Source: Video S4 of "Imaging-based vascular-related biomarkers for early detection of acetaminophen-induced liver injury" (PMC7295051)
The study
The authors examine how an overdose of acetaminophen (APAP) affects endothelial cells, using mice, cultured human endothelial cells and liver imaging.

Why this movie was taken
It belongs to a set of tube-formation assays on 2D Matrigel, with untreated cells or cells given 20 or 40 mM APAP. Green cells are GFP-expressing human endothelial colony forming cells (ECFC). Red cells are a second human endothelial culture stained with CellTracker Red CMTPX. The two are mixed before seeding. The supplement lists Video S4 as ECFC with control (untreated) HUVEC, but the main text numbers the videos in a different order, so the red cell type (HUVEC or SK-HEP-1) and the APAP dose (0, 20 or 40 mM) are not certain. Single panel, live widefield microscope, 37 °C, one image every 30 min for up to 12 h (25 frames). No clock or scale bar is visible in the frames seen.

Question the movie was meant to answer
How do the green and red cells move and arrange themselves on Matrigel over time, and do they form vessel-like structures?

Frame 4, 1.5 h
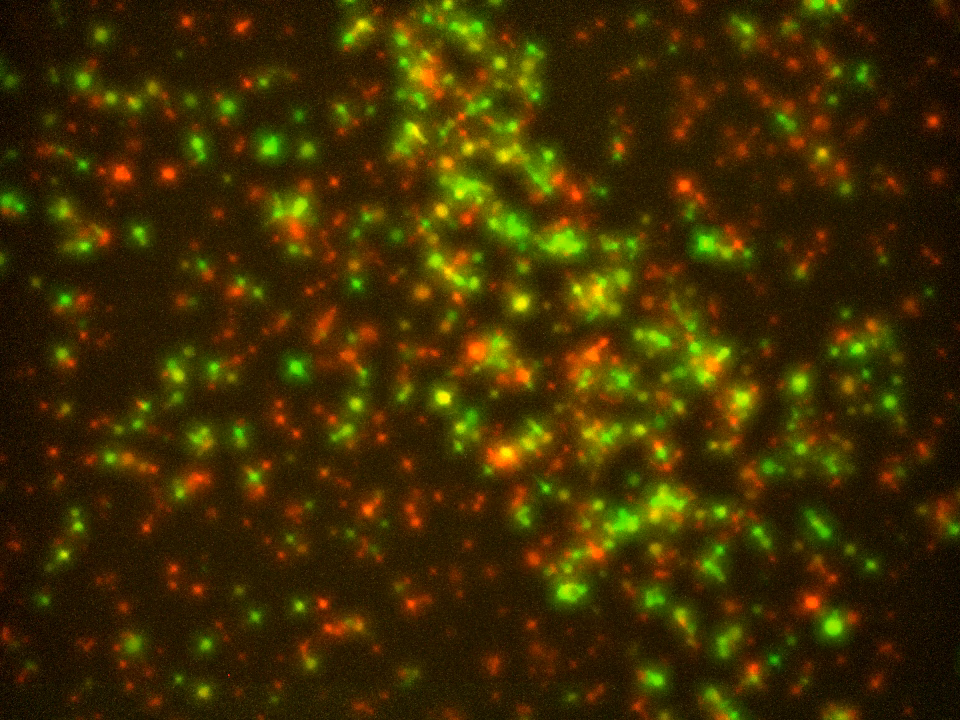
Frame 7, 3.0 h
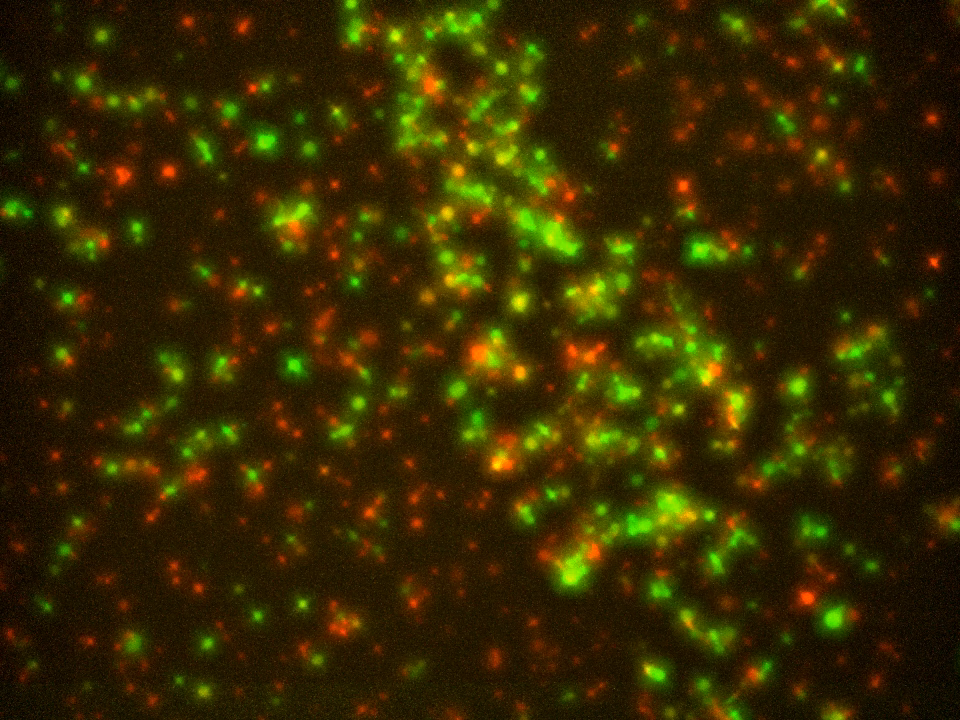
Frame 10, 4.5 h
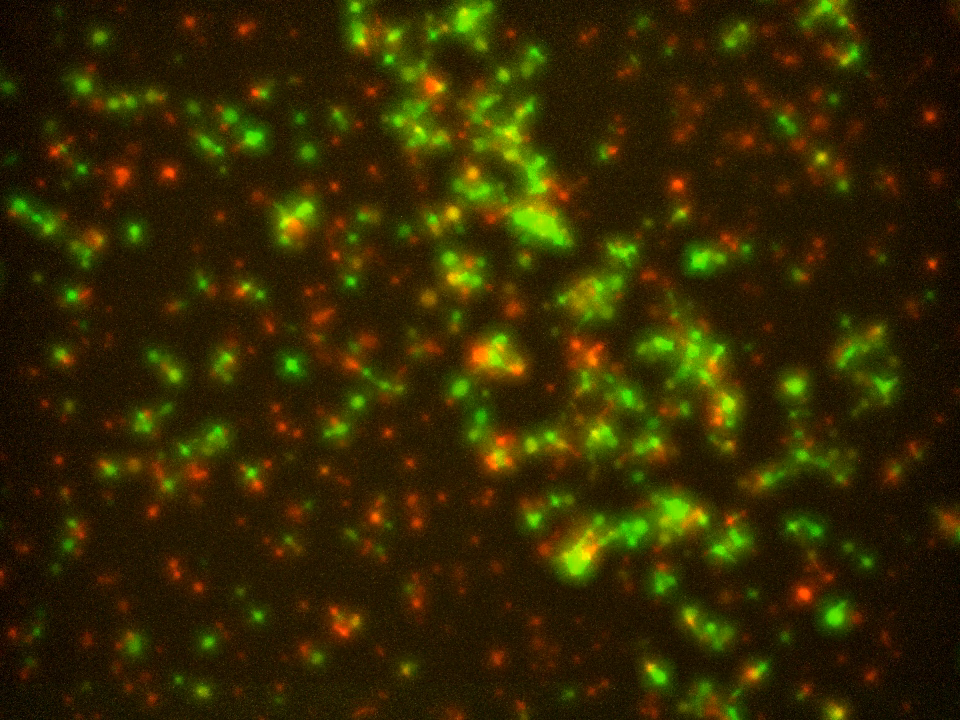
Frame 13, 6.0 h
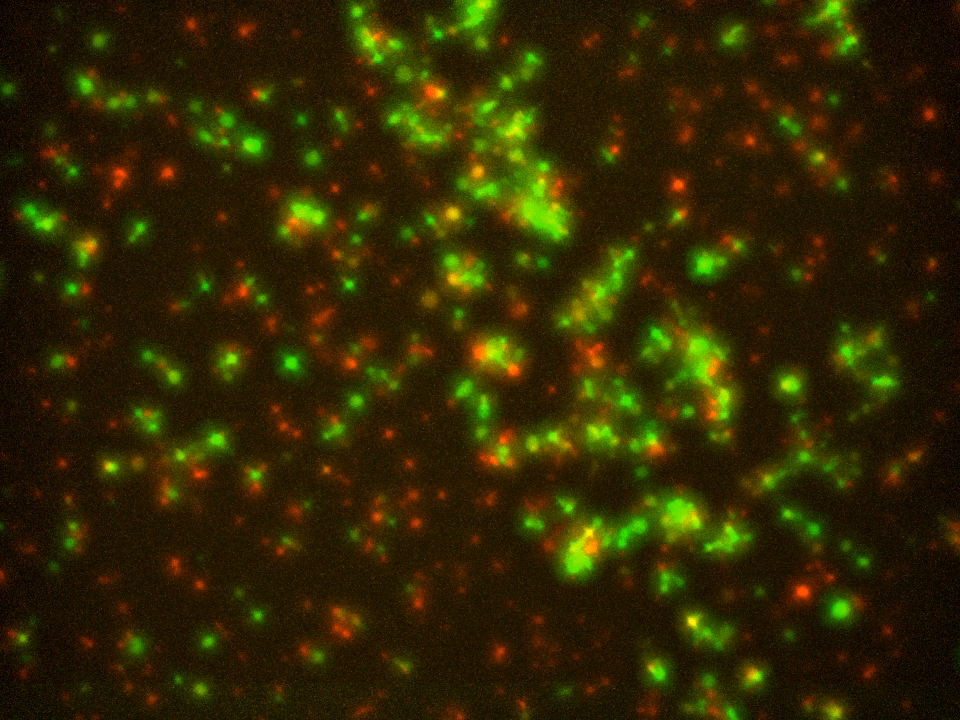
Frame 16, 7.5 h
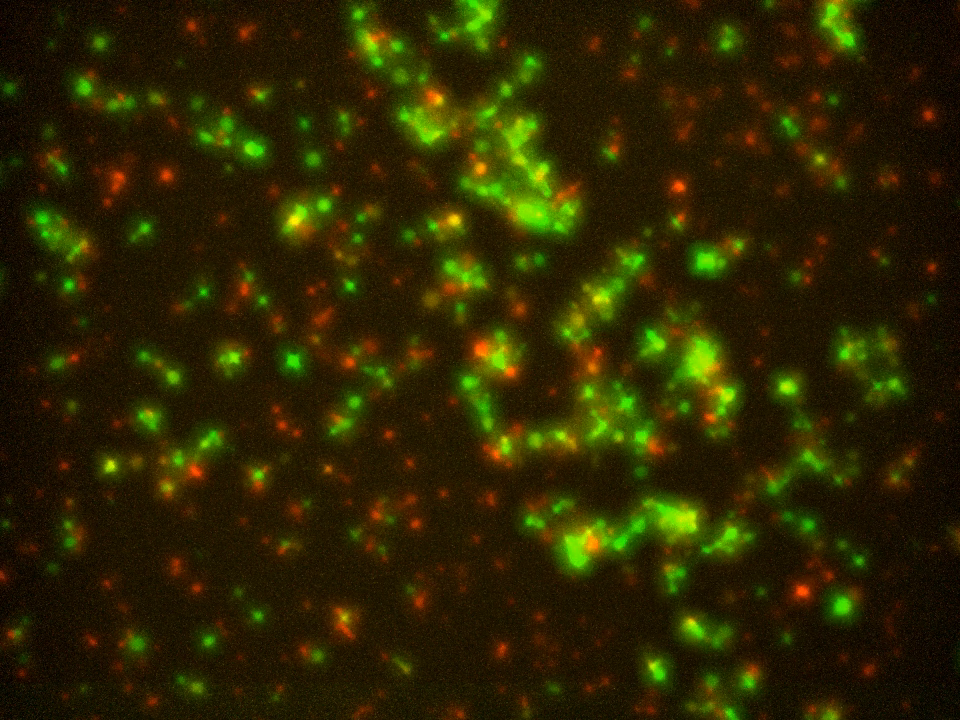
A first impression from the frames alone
Doubly labelled cell loses GFP within one interval but keeps a CMTPX spot that stays put for hours. Seen: the spot carries both labels from 0 h to 3.5 h. By 4.0 h it has only a dimmer CMTPX signal of similar size and place, still faintly traceable late in the movie. Established: free cytosolic GFP leaks on membrane rupture, whereas CMTPX reacts with thiols and much of it stays bound to protein. Inference: bleed-through alone is unlikely, because bled GFP should vanish with the GFP. The ECFC therefore lay on a CMTPX cell, had engulfed one, had taken up dye, or became autofluorescent on dying. The notes report that most of the other GFP losses also left CMTPX spots, which raises the question whether ECFC carrying CMTPX are more likely to be lost.

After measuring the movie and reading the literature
Green signal vanishes from cell, red dye remains
One bright green-and-red spot lost its green protein within half an hour while a dimming red remnant stayed for hours, which fits a dying cell leaking its protein; the cause was not tested, and too few such losses were seen to say whether red dye marks cells for loss.

The event is real. A compact yellow spot at (519,303) keeps both labels from 0 to 3.5 h. In the next frame its green falls from 159 to 48, then 26, while red goes 152, 126, 98 and stays visible to 12 h. The field neither moves nor dims; it is the only one of 179 green peaks to fall below half in that interval. A second cell at (304,605) does the same between f9 and f10.

What the loss means is inferred, for there is no death dye, z-stack or single-label well. The simplest reading is an ECFC losing its membrane integrity: free GFP leaks out and bound dye partly stays. The same abrupt loss of cytosolic GFP is established in dying macrophages, where a death dye was present (PMC5682879). In both cells the red also dims faster than red-only neighbours. For the main spot, the first step of that dimming could be bleed-through, but the second step survives every correction tested.

Where the red sat is less certain. The two centroids coincide within 0.7 px for eight frames, and red in green cells is common: 94 of 164 isolated green cells at 0 h, still 41 of 164 if 40% bleed-through is assumed, against 4% by displacement, with similar excess in three other movies. Dye carried over at mixing or passed between cells would do this; another thiol-binding dye does transfer in co-culture (PMC13030966). Against it, this spot is among the reddest of all, which also suits a CMTPX cell stuck to the ECFC. I put carry-over at 50%, adhesion at 33%, engulfment at 10%.

Whether CMTPX-carrying ECFC are more often lost cannot be told. Three of five losses here are in the redder cells and two in nearly dye-free ones; in other movies five of six are in the less red half. Following 150 cells gave 2/75 and 4/75, but two of those four were moving cells, leaving 2/75 each.

The paper plots network morphometry (Figures 3, S6) and bulk viability of the stained lines, not of ECFC (S1); it reports no such event. Figure 3A suggests that this movie is SK-HEP-1 with 40 mM APAP. An accepted loss in untreated V1 means APAP is not shown to be the cause. This is an ordinary kind of cell loss, plus a caution that red does not cleanly mark the second cell type.

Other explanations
1) ECFC stuck to or over a separate CMTPX cell, 33%: for, very bright red and widefield optics; against, centroids within 0.7 px and red dimming near the loss, though a partner dying too would also dim. 2) ECFC engulfing a CMTPX cell, 10%: concentric signals fit, but no halo, crescent or uptake is resolved. 3) Red autofluorescence on death, <5%: red was present from 0 h. 4) Bleed-through alone, <2%: red persists without GFP. 5) Movement or focus, 5%: neighbours unchanged, no new green spot. 6) CMTPX makes ECFC more likely to be lost: cannot tell. For: 3 of 5 main-movie losses have red/green ranks 0.78-0.94. Against: 2 of 5 have 0.07-0.10, and 5 of 6 in other movies are below 0.5; all 11 have mean 0.42, KS p=0.28. The tracked test gave 2/75 high-red and 4/75 low-red (Fisher p=0.68), but its strips show that 2 of the 4 low-red 'losses' are moving cells, leaving 2/75 and 2/75. That neither supports nor excludes a modest effect.

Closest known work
Nearest: PMC5682879 (opened): in dying macrophages cytosolic GFP falls precipitously 4-5 min after a membrane-impermeant dye enters. Same: abrupt GFP loss on membrane failure. Differs: pyroptosis, no CMTPX, death dye present. PMC13030966 (opened): thiol-binding MitoTracker passes from labelled to unlabelled co-cultured cells. Differs: other dye and cells. PMC10353338 (abstract only): DiI transfers and labels dead cells. PMC11059358 (abstract only): entosis. Left as new: only the setting, GFP-ECFC with CMTPX-stained SK-HEP-1 on Matrigel, and that red does not cleanly mark the second cell type there.

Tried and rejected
Drift, intensity and repeated frames; bleed-through at 8-40%; bleaching by red-only spots. Withdrawn from my first version: the tracked 2/75 against 4/75 as evidence against enrichment, since two were motion; and the red fall to 0.40 in high-red survivors as a clean proof, because that half was chosen for high red and regresses to the mean. Over all 144 survivors red fell in 111, median 54 -> 27, while green rose in every red quartile; the lowest quartile went only 20 -> 16. Raw detector counts of a check are not death rates: many V1, V2 and V5 candidates move. V3 (888,570) rejected for red saturation. GFP before loss is a lower bound because of clipping.

